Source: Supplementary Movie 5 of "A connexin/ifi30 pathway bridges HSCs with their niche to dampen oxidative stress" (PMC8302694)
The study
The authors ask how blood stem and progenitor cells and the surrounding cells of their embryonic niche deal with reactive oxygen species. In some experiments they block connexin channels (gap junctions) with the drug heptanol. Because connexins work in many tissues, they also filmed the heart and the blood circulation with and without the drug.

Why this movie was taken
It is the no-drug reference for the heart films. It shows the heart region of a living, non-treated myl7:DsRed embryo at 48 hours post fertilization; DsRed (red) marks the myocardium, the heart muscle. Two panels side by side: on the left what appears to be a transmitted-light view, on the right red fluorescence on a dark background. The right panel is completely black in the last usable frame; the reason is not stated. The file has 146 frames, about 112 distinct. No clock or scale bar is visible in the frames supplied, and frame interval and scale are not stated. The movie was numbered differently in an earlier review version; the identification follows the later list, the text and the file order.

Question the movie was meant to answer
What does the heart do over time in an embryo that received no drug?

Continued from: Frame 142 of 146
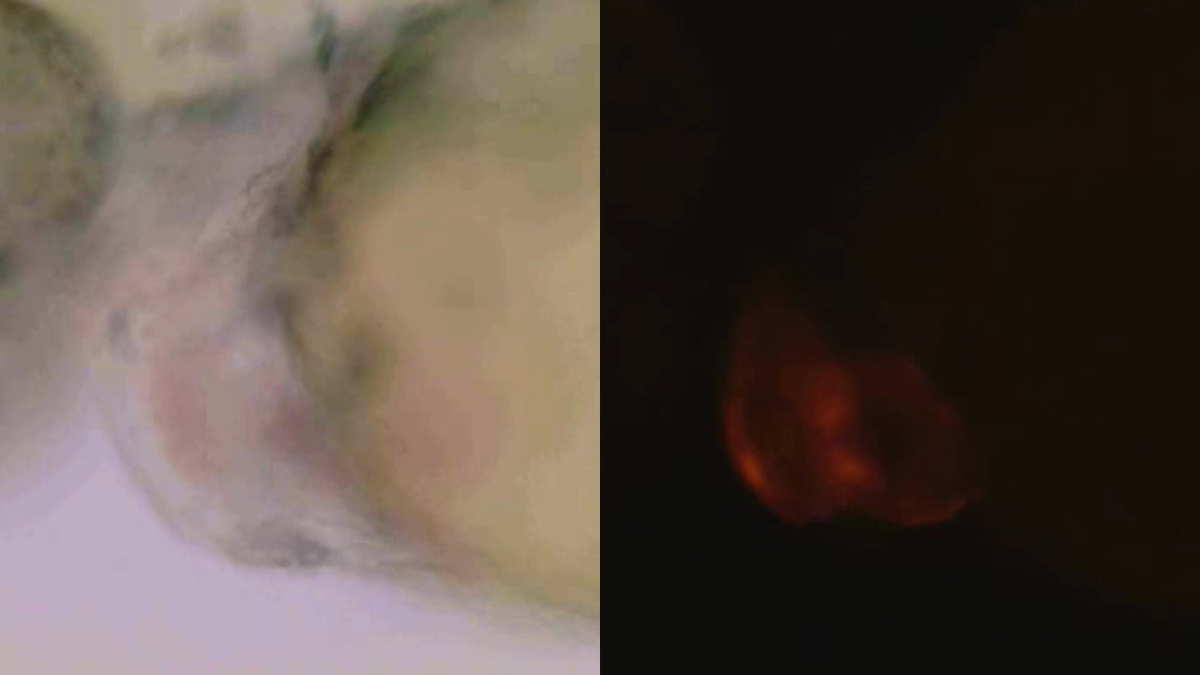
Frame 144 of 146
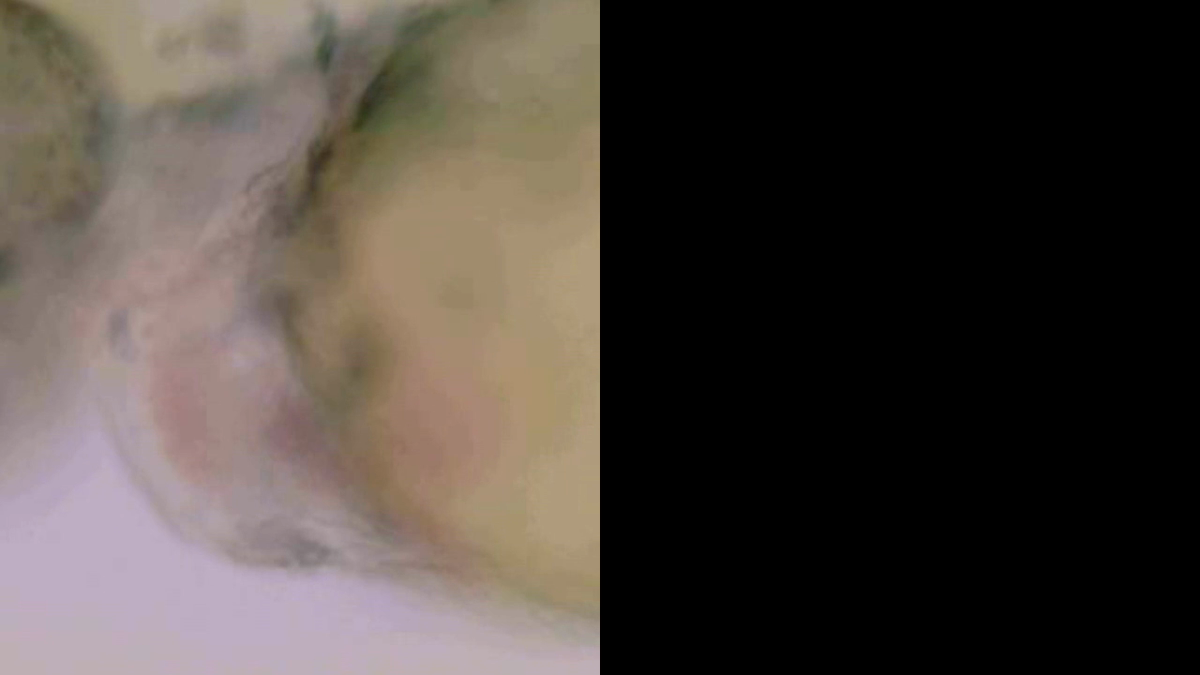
The heart shows no clear new movement here: the red cells still tint the ventricle and form a darker patch beside the atrium, and any deepening of that tint is too slight to read as filling. The DsRed signal disappears completely, but this cannot be biological. DsRed is a stable protein that cardiomyocytes cannot lose within two frames, and neither arrest nor contraction would remove it. The faint background light vanishes too, so the fluorescence clip has probably ended before the transmitted-light one. In the 1 mM heptanol film of this study the reverse happens, the transmitted view ending while DsRed remains, so the two views appear to be separate clips.

Separate clips would also explain the mismatches between blood and walls, so the agreement at frame 22 should not count as evidence of forward transfer.

Up to that point, the untreated myocardium repeatedly alternated between atrial and ventricular filling, without a visible progressive decline. That fits working atrioventricular coupling, but rate, conduction delay and output remain unmeasured.

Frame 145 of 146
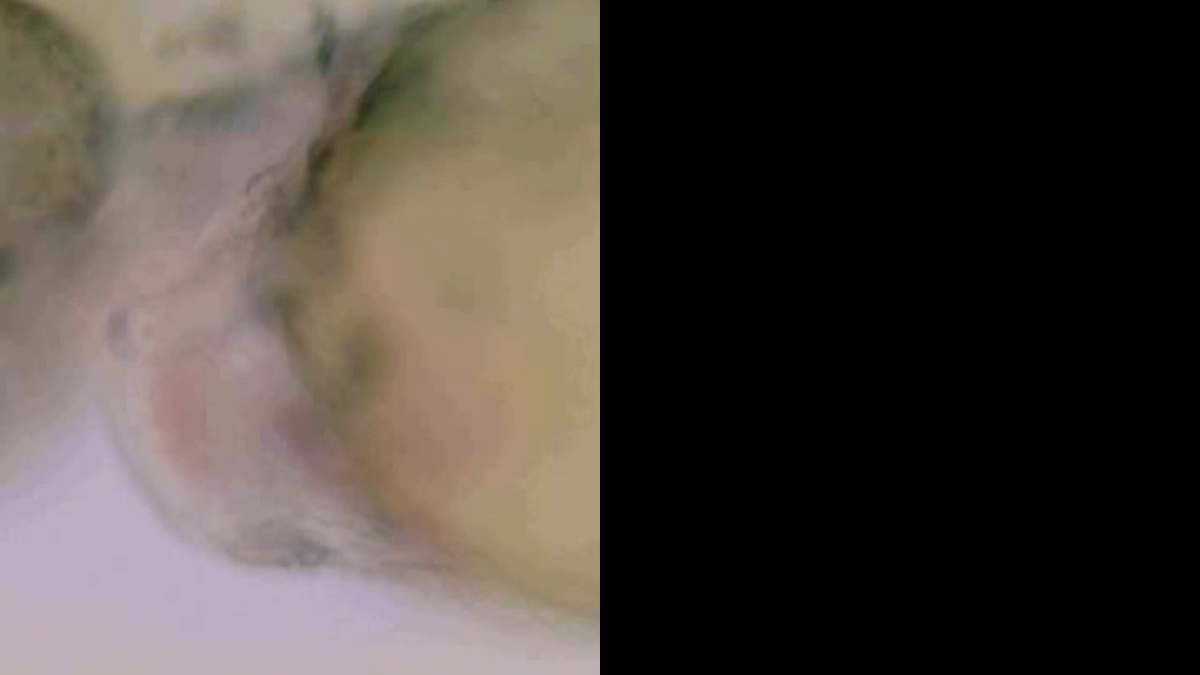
The heart shows no resolvable beat in this single step. Red cells still tint the ventricle and still form a darker patch beside the atrium, against the yolk. That patch loses a little of its edge on the ventricular side, but the change is blocky and the ventricular tint neither grows nor pales with it, so compression explains it better than blood crossing the canal. Blood held in both chambers could belong to a brief moment of any beat, so this is not evidence of a pause or arrest.

The DsRed panel stays black while the transmitted-light view continues, as expected if the fluorescence clip has ended, so wall motion can no longer be checked against the blood. The evidence for coordinated beating without drug therefore still rests on the earlier alternation of the DsRed-marked chambers, and this step adds nothing about rate, conduction or output.

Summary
The two-day heart works as two muscular chambers in series: venous blood enters the atrium, crosses the atrioventricular canal and leaves through the ventricle. In zebrafish generally, atrial pacemaker cells start each beat, and current is delayed at the canal, whose muscle expresses connexins thought to form low-conductance gap junctions (PMC8558220). Times can be given only as frames, and a new picture appears only about every third frame. The opening nine frames hold one picture, with the DsRed-marked ventricle full beside a smaller atrium. By frame 10 the ventricle has narrowed by about a quarter and the atrium has rounded up. The ventricle partly relaxes by 13 and is full again at 22, 40, 64, 79, 91, 103 and 136; it is clearly narrowed at 10, 67, 82–90, 94, 106–117, 133 and 139. The atrium's upper wall draws in at 22, 34, 79, 103 and 124. The junction shifts headward as the ventricle narrows and back as it refills. Red cells also shift back and forth, the ventricle darkening as the atrial side pales, but their timing shows no consistent relation to the DsRed walls, so the two panels are probably separate, unsynchronised clips. DsRed disappears by frame 144, probably because its clip ended.

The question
Partly answered. Without drug, the heart keeps beating: atrium and ventricle repeatedly fill and empty in opposition, with no visible progressive decline while DsRed can be seen. Frame 109, a refreshed picture with a narrow ventricle against a round atrium, is the clearest contracted state. After the drawn-in atria at 34, 79, 103 and 124, the next new picture or pictures show a narrowing ventricle, the order expected from atrium-to-ventricle conduction, though neighbouring pictures could belong to different beats. Repeated frames, compression and the unknown interval prevent estimates of rate, regularity, conduction delay or output. Forward flow is not directly shown, and at this age blood also runs backward through the canal for about a third of each cycle (PMC2773122). As a reference, the film is useful: walls move about as much in the 50 µM heptanol film, but much less in the 1 mM film, where the atrium stays large and round. These are single embryos, so this is a comparison of examples.

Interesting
First, the junction travels much more than the ventricle's outer wall, which stays almost fixed. A shortening ventricle may draw the canal toward itself and help fill the atrium. I am fairly sure of the motion, less of the function; high-speed light-sheet imaging with tracked cardiomyocytes and venous red cells could test it.

Second, a bright DsRed spot persists low on the ventricle's outer wall and rises each time the ventricle narrows, so the ventricle probably shortens lengthwise as well. The spot could mark locally thicker muscle, higher myl7 promoter activity or a wall seen edge-on. The motion is clear, the cause of the brightness unknown; three-dimensional imaging with a membrane or nuclear marker would separate these.

Third, the atrium keeps a dim lumen even at its smallest, as at frames 22 and 64. It may retain blood after each beat, or sampling may miss its smallest size. I am moderately sure of the open lumen, unsure about retained blood; fast three-dimensional volume measurements with labelled red cells would test it.

